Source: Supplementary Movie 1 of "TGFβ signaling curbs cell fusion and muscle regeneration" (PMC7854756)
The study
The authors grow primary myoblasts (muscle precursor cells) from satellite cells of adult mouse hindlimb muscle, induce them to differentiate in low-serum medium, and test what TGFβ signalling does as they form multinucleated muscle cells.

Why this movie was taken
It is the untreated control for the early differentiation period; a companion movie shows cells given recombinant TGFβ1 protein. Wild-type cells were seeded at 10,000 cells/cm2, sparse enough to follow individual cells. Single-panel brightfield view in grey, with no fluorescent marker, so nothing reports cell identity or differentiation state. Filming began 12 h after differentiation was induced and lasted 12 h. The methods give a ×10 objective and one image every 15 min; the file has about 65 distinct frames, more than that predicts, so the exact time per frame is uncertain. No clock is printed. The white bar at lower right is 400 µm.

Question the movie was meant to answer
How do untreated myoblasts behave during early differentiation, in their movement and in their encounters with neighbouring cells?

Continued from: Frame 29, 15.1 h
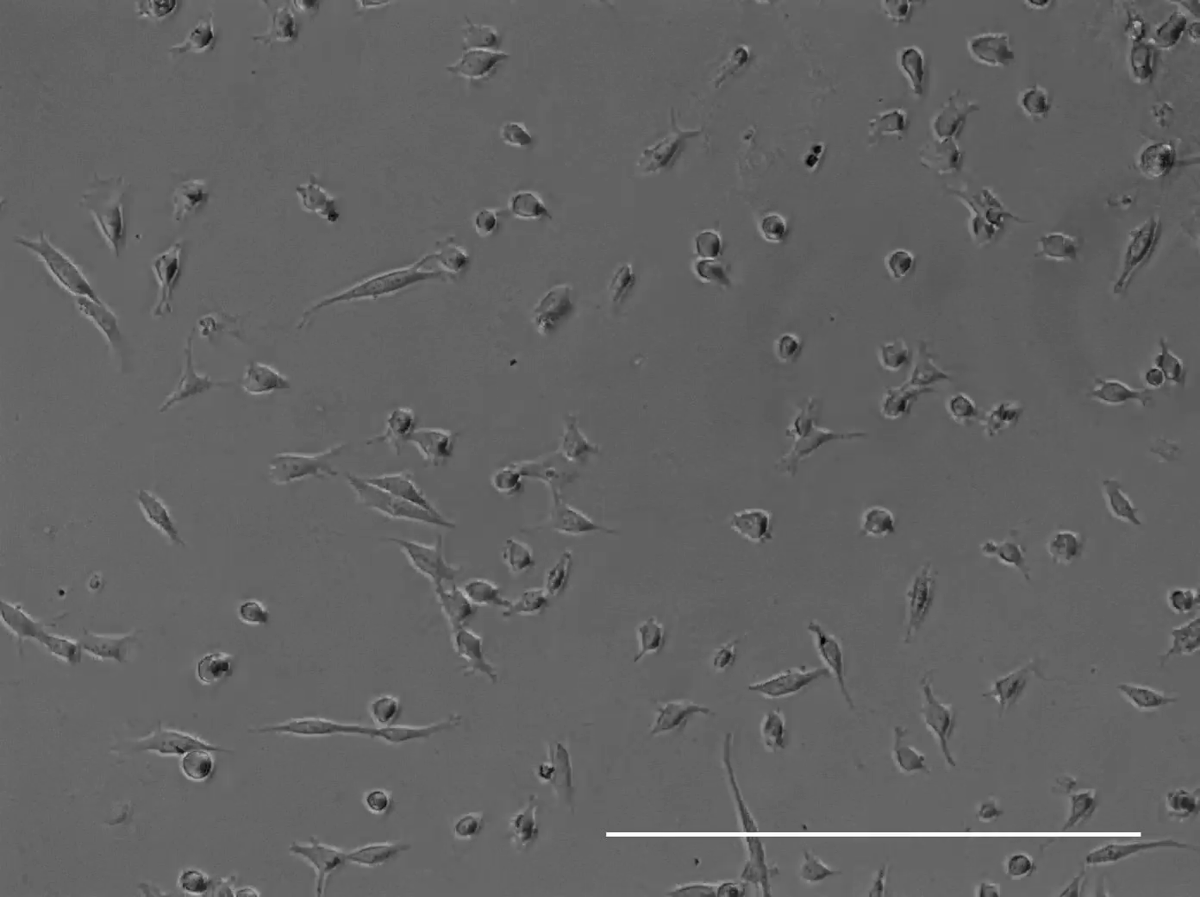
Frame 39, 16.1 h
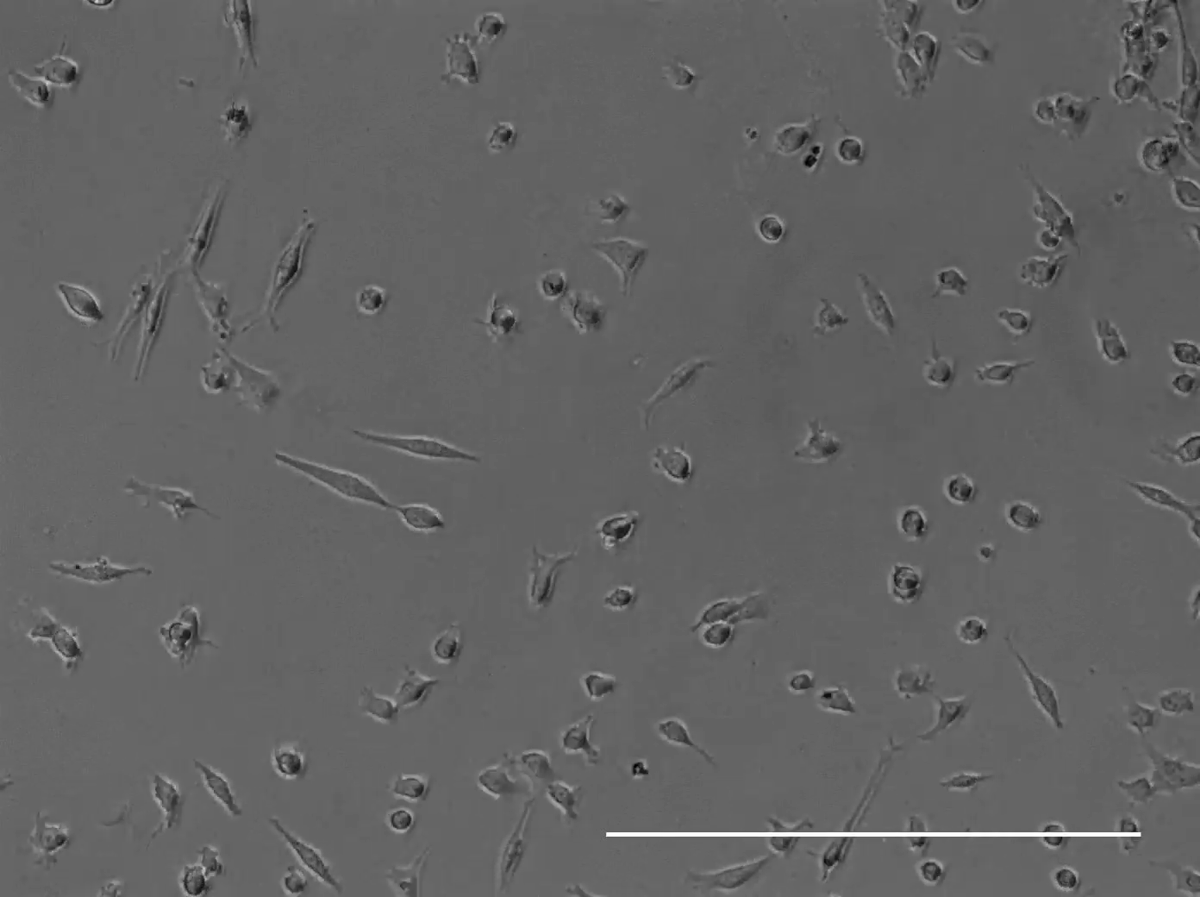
The lengthwise alignment I noted is the most durable contact so far, yet it resolves back into separate bodies. The side-by-side pair holds for about half an hour while a neighbour attaches at its end. The border within the pair then becomes hard to trace as the group slides out into one slender structure, first about 195 and then 230 µm long. Fully stretched, it shows three thick bodies joined by two narrow waists, matching the three cells that entered it, so cells sliding end to end explain it better than early fusion. About 10 minutes later the neighbour has gone, leaving a spindle of roughly 90–100 µm necked to a small cell, probably the original pair, with a separate spindle beside it.

The 155 µm bridged spindles lost their link early, so that was probably adhesion rather than fusion. The branched chain below dispersed, and the spindle above the hub lost its small cell and then left or shortened.

Meanwhile, several elongated cells have lined up side by side in the upper left, and the upper-right cluster has become denser. Local contact seems to be increasing there despite continued crawling.

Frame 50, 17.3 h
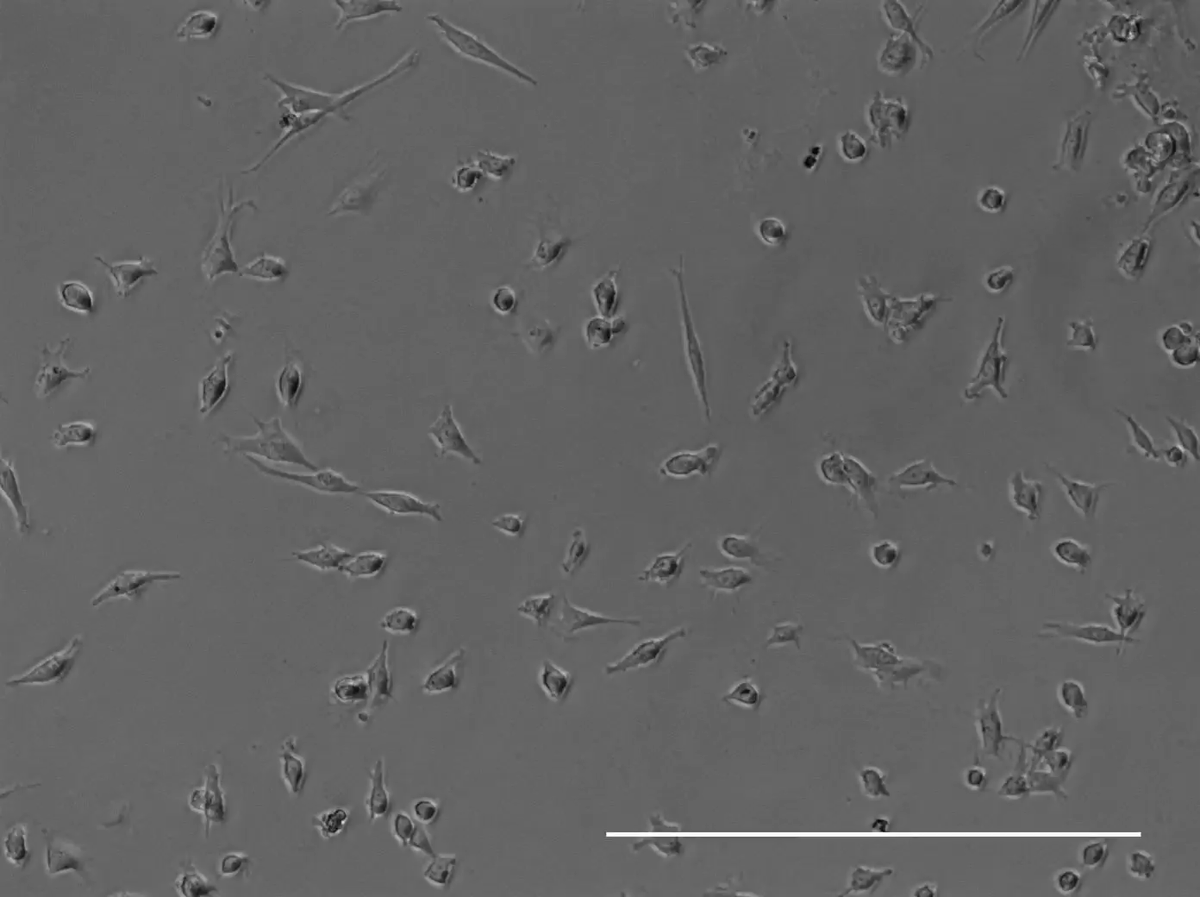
The necked contact left from the earlier pair outlasts most others, yet it too yields. For roughly 40 minutes the 100 µm spindle keeps its small partner, which stretches from nearly round into a second spindle, until together they span about 160 µm and their far tip reaches a neighbouring chain. The neck stays narrow throughout, which favours two adhering cells over a merged one. A broader, branched cell with a round one at its tip then occupies the site, and later a new end-to-end chain of three cells. Surviving adhesion probably lets crawling cells pull on each other and stretch, without committing them to fusion.

The parallel cells in the upper left scattered early, so the increase in contact I suggested there did not last. Above them, a long structure appears, varies in length and now spans about 160 µm, with a second cell body overlapping it; crossing cells, close adhesion or early fusion could explain it. The upper-right cluster persists but has thinned.

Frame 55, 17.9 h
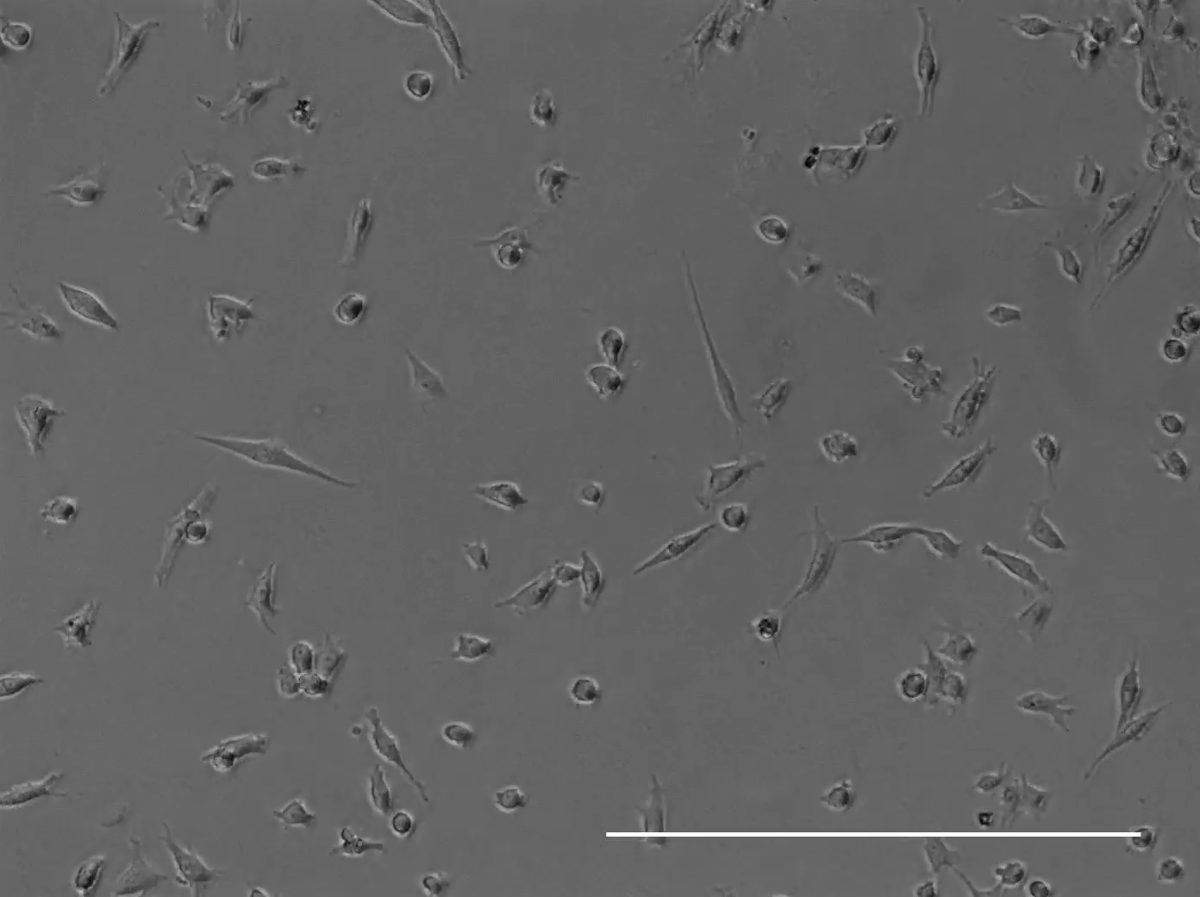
The myoblasts keep exchanging partners, and here elongation clearly does not need a neighbour. In the three-cell chain I noted last, two cells leave early. The broad cell that stays, or one that took its place, then stretches from about 80 to 125 µm with nothing attached, probably by polarized protrusion and anchoring at both ends rather than by fusion.

The 160 µm structure in the upper left still holds two bodies at first, then breaks up into shorter cells, so crossing or adhesion explains it better than fusion.

Two contrasting behaviours last the whole interval. A slender central spindle holds its place and lengthens from about 125 to 140 µm, touching a neighbour briefly along the way, while a compact pair beside it stays joined across a visible border. Such adhesion could give fusion time to proceed, but none is evident. Elsewhere contacts re-form: cells right of centre now link end to end in an arched chain.

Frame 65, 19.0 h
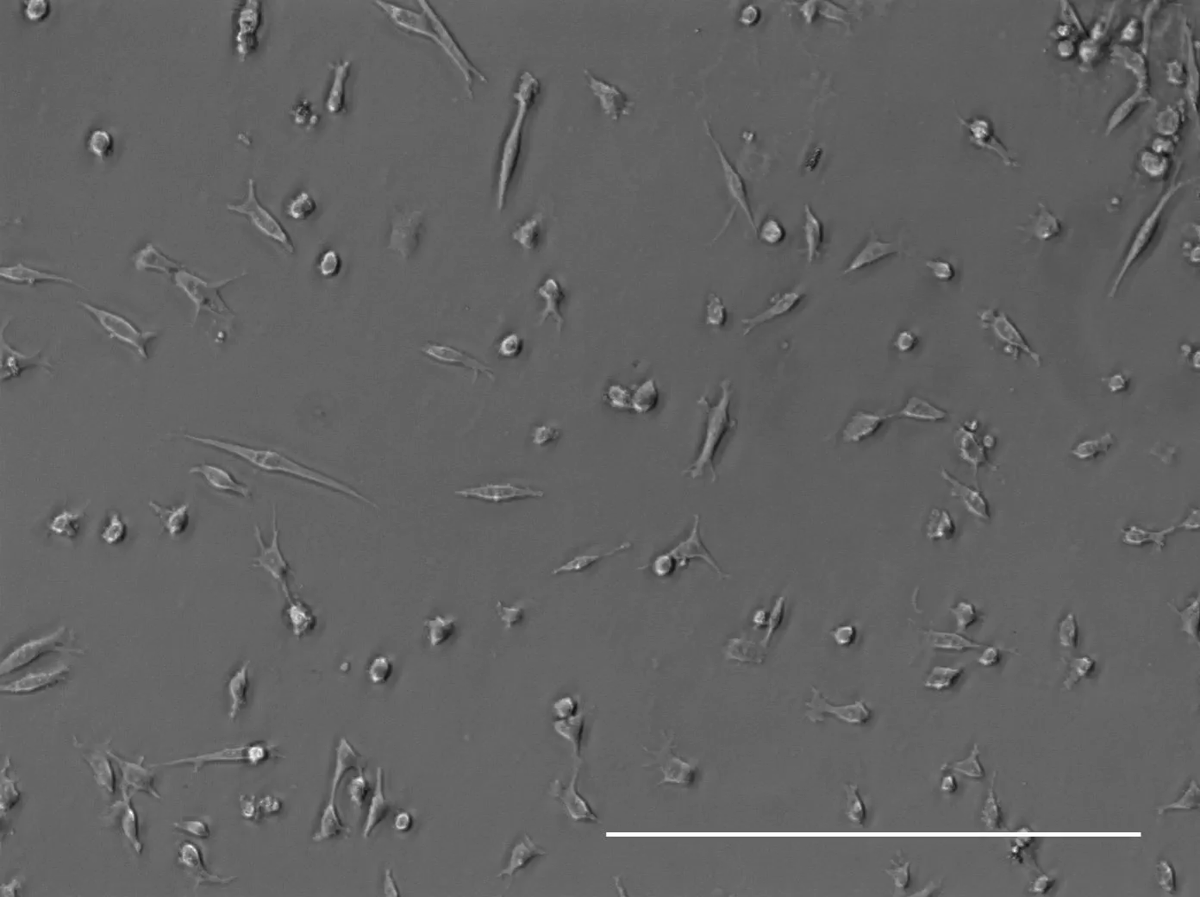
The myoblasts now show clearly that elongation can be sustained without partners. The unattached spindle I described last holds its place for the whole interval and lengthens gradually from about 125 to 155 µm. A small cell settles close beside it later, with a gap still visible, so protrusion against anchored ends probably drives the growth rather than fusion. Whether this reflects differentiation is unknown without a marker.

The compact central pair stays together throughout, yet its border remains: over an hour of contact has not visibly become fusion. Two spindles at the top edge also stay close together and extend, still separately outlined.

Other associations remain brief. Above the unattached spindle, cells gather into a branched group, then string into an end-to-end chain spanning roughly 200 µm, which breaks into single cells within about 10 minutes. The arched chain dispersed early, and the 140 µm central spindle soon left or shortened. Durable and fleeting contacts thus coexist, perhaps because adhesion strength or motility differs between cells.

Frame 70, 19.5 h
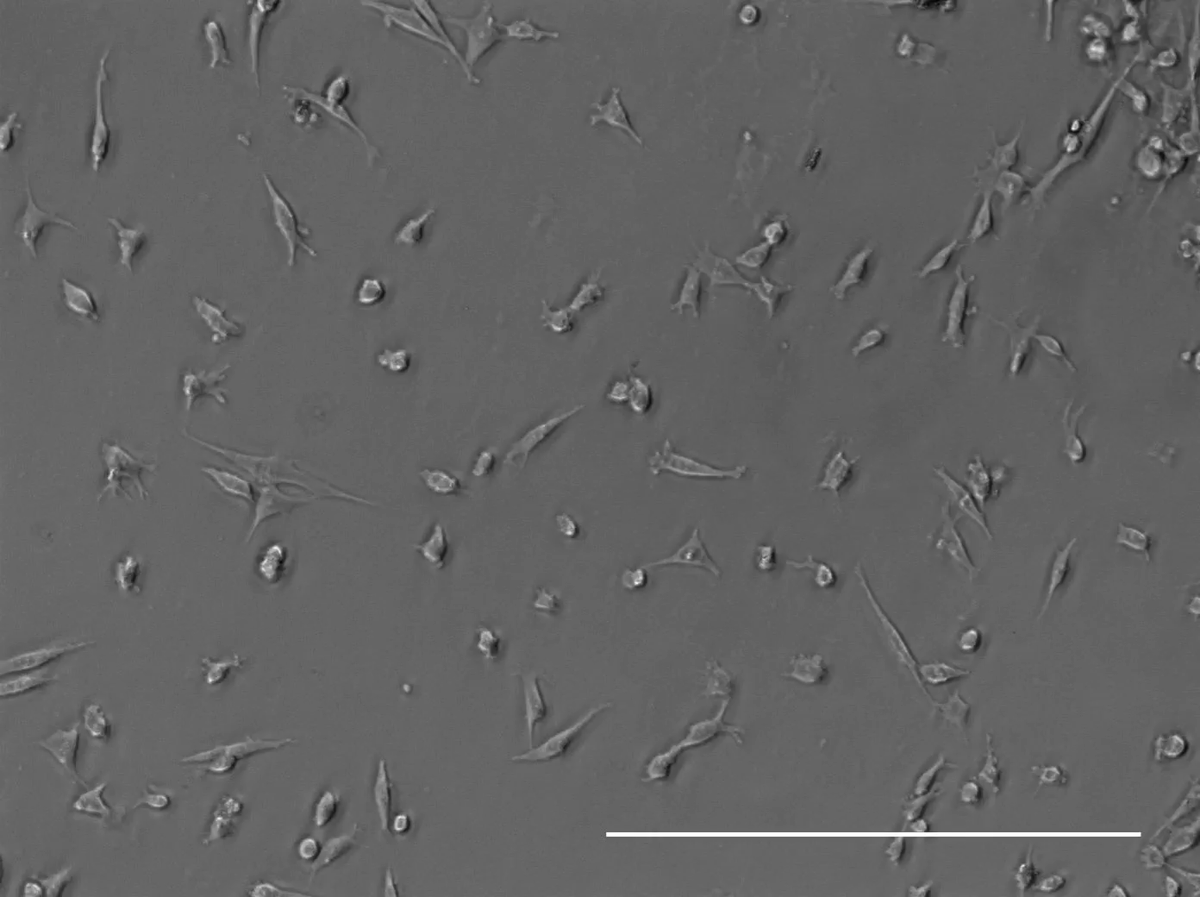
The unattached spindle I described last now acquires partners, making it the strongest fusion candidate so far. A neighbour from below links to a smaller cell, lets go of its rounded companion and reaches the spindle's middle within about 20 minutes. The spindle keeps its roughly 160 µm span, so its ends are probably still anchored, while its body flattens and broadens around the contact. Its border with the newcomer becomes hard to trace, although the small cell beside them stays clearly outlined under the same optics, which changed at about 19.0 h and altered how all cell edges look. Early fusion could explain this, but so could thin, overlapping protrusions; only persistence, or a marker of shared cytoplasm, would separate them.

Other lasting contacts have not advanced as far. The compact central pair and two parallel cells at the left edge remain joined or close but separately outlined, and the top-edge spindles gain a broad neighbour. Meanwhile a lower-left chain links up and breaks within minutes, so stable contacts still form amid rapid partner exchange.

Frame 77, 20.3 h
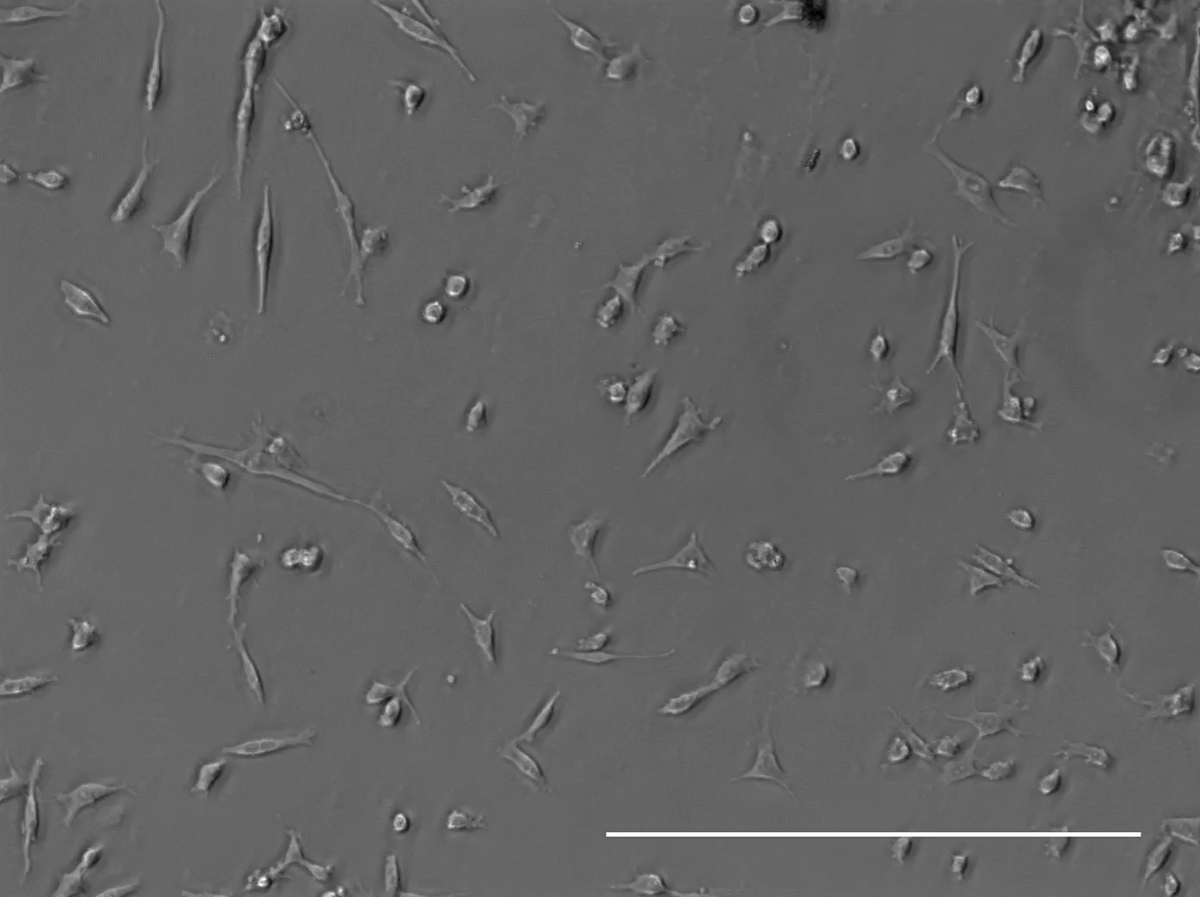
The strongest fusion candidate has come apart, so its hard-to-trace border was overlap or adhesion. The newcomer first stays pressed against the spindle's middle, then narrows to a thin contact and is gone by the end. The spindle meanwhile slims, keeps its roughly 160 µm span and meets another elongated cell at one tip, the two together reaching about 220 µm with a narrow join. A ruffled cell, probably one that approached from above, now overlaps its middle; the small outlined cell beside it remains separate. Firm anchorage probably makes this spindle a repeated meeting place without committing it to fusion.

In the upper left, a slender cell lengthens steadily from about 85 to 175 µm, mostly after losing its rounded companion; a neighbour touches it only late. Polarized protrusion from a fixed end explains this better than fusion.

The compact central pair persists with separate outlines, while the parallel left-edge pair has separated. Below the candidate, two rounded bodies stay paired, either a recent division or adhering cells.

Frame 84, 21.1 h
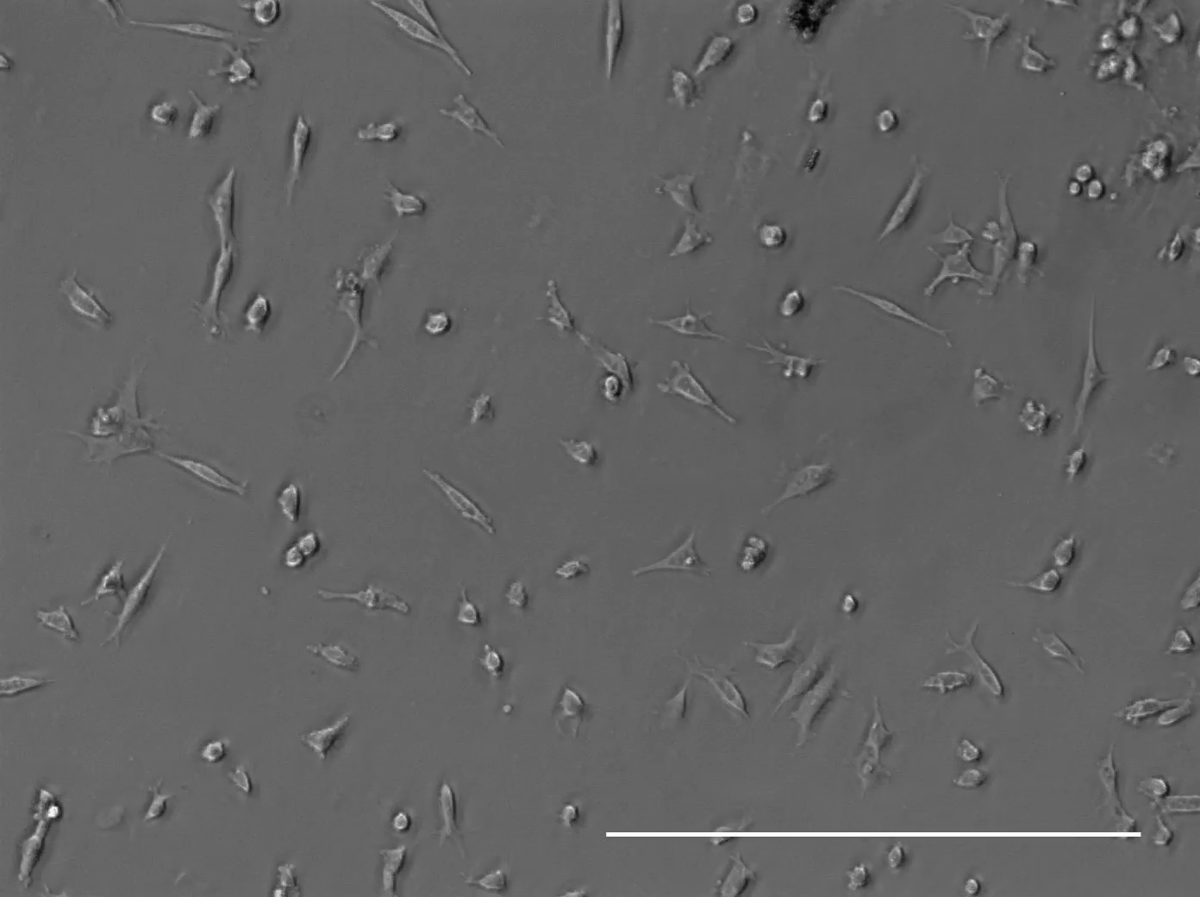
The myoblasts now let go of even their best-anchored elongated shapes. The 160 µm spindle that served as a meeting place is lost within about 20 minutes, leaving shorter, separately outlined cells, so its anchorage was only temporary. The site then refills: a broad ruffled cell joins a chain of more than 180 µm, and by the end a similar cell has rounded bodies over it and a 75 µm spindle at its edge.

The slender upper-left cell shortens from roughly 165 to 80 µm, mainly late, while its forked lower end stays out. The small granular body on its upper process moves down with it. Probably one end detached and myosin contraction pulled it in, which supports anchored protrusion rather than fusion.

The compact central pair also ends. A gap opens between the two cells, a neighbour's process reaches one of them, and one compact body is left beside a flattened cell in a chain. The partner has spread or been replaced, so about three hours of contact passed without visible fusion.

New contact forms elsewhere. Two cells near the upper-left spindle meet, hold and stretch end to end to about 120 µm with a narrow waist, and in the lower centre several spindles gather side by side, still separately outlined. A round cell right of centre has kept its place since about 14.3 h while neighbours touched it and left, so not every cell is crawling.

